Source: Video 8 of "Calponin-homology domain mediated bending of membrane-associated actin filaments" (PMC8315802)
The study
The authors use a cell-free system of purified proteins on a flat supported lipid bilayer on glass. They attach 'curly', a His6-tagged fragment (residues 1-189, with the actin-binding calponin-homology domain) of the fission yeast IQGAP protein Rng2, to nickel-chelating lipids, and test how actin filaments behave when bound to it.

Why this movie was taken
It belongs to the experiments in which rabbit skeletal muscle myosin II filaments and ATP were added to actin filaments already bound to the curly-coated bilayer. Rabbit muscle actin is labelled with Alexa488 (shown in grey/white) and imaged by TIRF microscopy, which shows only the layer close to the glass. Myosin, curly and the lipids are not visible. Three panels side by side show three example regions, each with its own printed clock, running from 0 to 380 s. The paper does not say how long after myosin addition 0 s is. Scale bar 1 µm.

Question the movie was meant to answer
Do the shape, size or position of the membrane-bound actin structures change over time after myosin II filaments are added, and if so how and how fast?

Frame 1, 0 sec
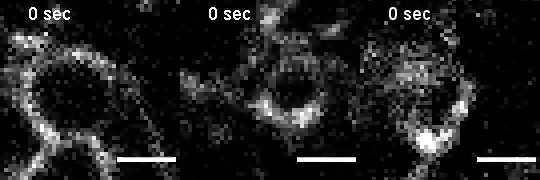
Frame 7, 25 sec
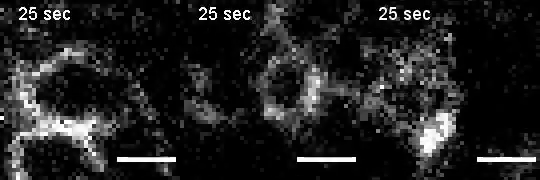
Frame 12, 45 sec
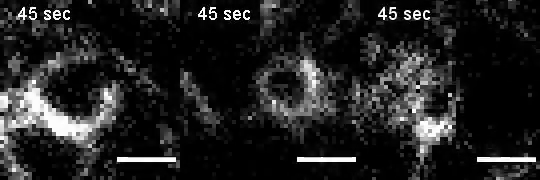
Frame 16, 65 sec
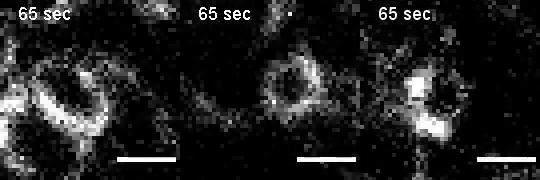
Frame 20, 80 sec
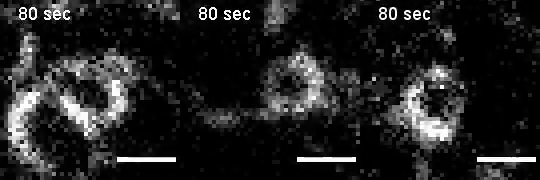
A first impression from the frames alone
A dense actin segment travels round the ring, parks on one flank, then resumes in the same direction. Seen: dense actin moves from the base up one flank at about 20 nm/s in the first 30 s. It stays on that flank for over a minute while a side clump or strand lies beside it, then passes toward the far arc after the clump fades near 190 s, reaching it by 225–240 s. Inference: net circulation of filaments or rotation of the ring, with the outside attachment acting as a brake. Net motion in one direction would suggest that filament polarity in the ring is not fully mixed. Density redistribution without transport round the ring is also possible.

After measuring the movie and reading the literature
Actin ring turns early; later patches swap
After muscle myosin is added, one bright patch in one actin ring moves counter-clockwise for 40 s, a rotation the authors already report, but the later 'parking' and 'resuming' look more like one patch fading and another appearing than like one piece held by a brake.

Two tests came out against parts of this story. When every feature in the ring wall is followed, rather than chosen ones, 6 of 6 move counter-clockwise in the first 40 s but only 11 of 27 afterwards. And the tie between the bright flank and the clump beside it rests on one shared step: within the periods before and after it, the correlation is 0.13 and -0.06. Sparse labelling, which the cause needs, cannot be had from this movie.

What is seen is this. Two bright patches lie at the base of one ring. The right-hand one moves about 70 degrees counter-clockwise in 40 s, about 16 nm/s; the left one stays. One flank is then bright and stationary until about 180 s, with an outside strand beside it. As flank and strand dim, a separate patch rises on the upper left, from 175 to 230 s, with no continuous bright track between the two. Outside signal on that side rises first, by about 15 s, but the link is weak and the wall stays bright when that signal dips.

So the first movement is confirmed, the parking is confirmed as a stationary bright flank, and 'resumes' is not confirmed as transport. The brake predicts a faster ring on release. The whole-wall rate is 0.37 and 0.19 °/s with the clump, 0.01 °/s in the 65 s after it, then 0.41 and 0.10 °/s. One event cannot exclude a brake, but it lends none support. The same domain in solution slows actin on muscle myosin and stalls filaments (PMC9610768), so slowing needs no tether.

One-way motion is supported early and in the neighbouring ring, where 28 of 36 tracked features go counter-clockwise; the third ring gives 13 of 26, and Video 7 gives one weak case of three. In Video 2, without myosin, a flank where a tail joins holds its brightness at one angle in 24 of 27 frames, although the pattern shifts before about 14 s. That shows a parked flank needs no stalled rotation; it does not prove overlap here.

The paper states the main point: 34 of 36 rings rotate counter-clockwise. Its Figure 3E appears to show this ring, bright at the base at 0 s and at the top at 400 s, and 14 of 14 filaments bend in one sense relative to the plus end, so biased polarity is expected. What is left as new is a speed for one ring and an exchange of patches, cause untested. I score it low.

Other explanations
A. Slow rotation of the wall past fixed strand overlaps, throughout. For: whole-wall shift is positive or nil in all six windows and panel 1 drifts the same way (28 of 36). Against: 11 of 27 features counter-clockwise after 40 s in this ring. About 0.2.
B. Brake on one travelling segment (first reader). For: rotation slows while the clump is present, 1.42 to 0.37 to 0.19 °/s. Against: 0.01 °/s on clump loss, 0.41 °/s only about 60 s later, then 0.10; no continuous track. One event, so not excluded. About 0.1.
C. No transport at any time. Against: the early patch is seen moving in raw frames, 6 of 6 features agree. About 0.05.
D. Drift, centring, focus, bleaching or saturation. Against: rates survive centre jitter of about 0.6 native pixel, the wall mean rises from 109 to about 150, saturation <0.3%. The changing radius in the first 45 s remains a weakness. About 0.05.

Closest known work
PMC8315802 (source, opened): same rings and direction, 34/36 counter-clockwise; lacks angular speed or any pause. It is the nearest; what is left as new is only a speed for one ring and a fade-and-appear sequence in that ring. 
PMC9610768 (opened, passages): the same domain, soluble, slows actin on muscle HMM (0.035 µm/s at 100 nM, 0.0057 µm/s at 200 nM, 1 mM ATP) and raises the stalled fraction; same order of speed, so slowing needs no tether; no rings. 
PMC12867714 (opened, passages): Chara myosin XI makes persistently clockwise rotating actin rings; one-way ring rotation, but chirality comes from the motor and the rings are collective. 
PMC12056559 (search abstract only): simulated pinned filaments that rotate, fluctuate or beat. 
PMC4932180 (search abstract only): still and rotating myosin clusters in cytokinetic rings.

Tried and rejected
Hand-seeded gap tracks as proof of steady rotation after 40 s: withdrawn as main evidence, since unselected tracks give 11 of 27. East wall/outside r=0.83-0.89 as proof of overlap: withdrawn, it is one shared step. One transport speed for 0-240 s: no continuous track. Intensity-weighted mean angle as motion at 190-240 s: two exchanging patches give the same result. Panel 3: 13 of 26, fills in. Video 7 upper-left ring: low correlation. Video 2 as a wholly stationary control: only true after about 14 s. A check and the last part of a check failed and were redone in checks. No myosin movie without outside strands was found, so the brake has no clean control.

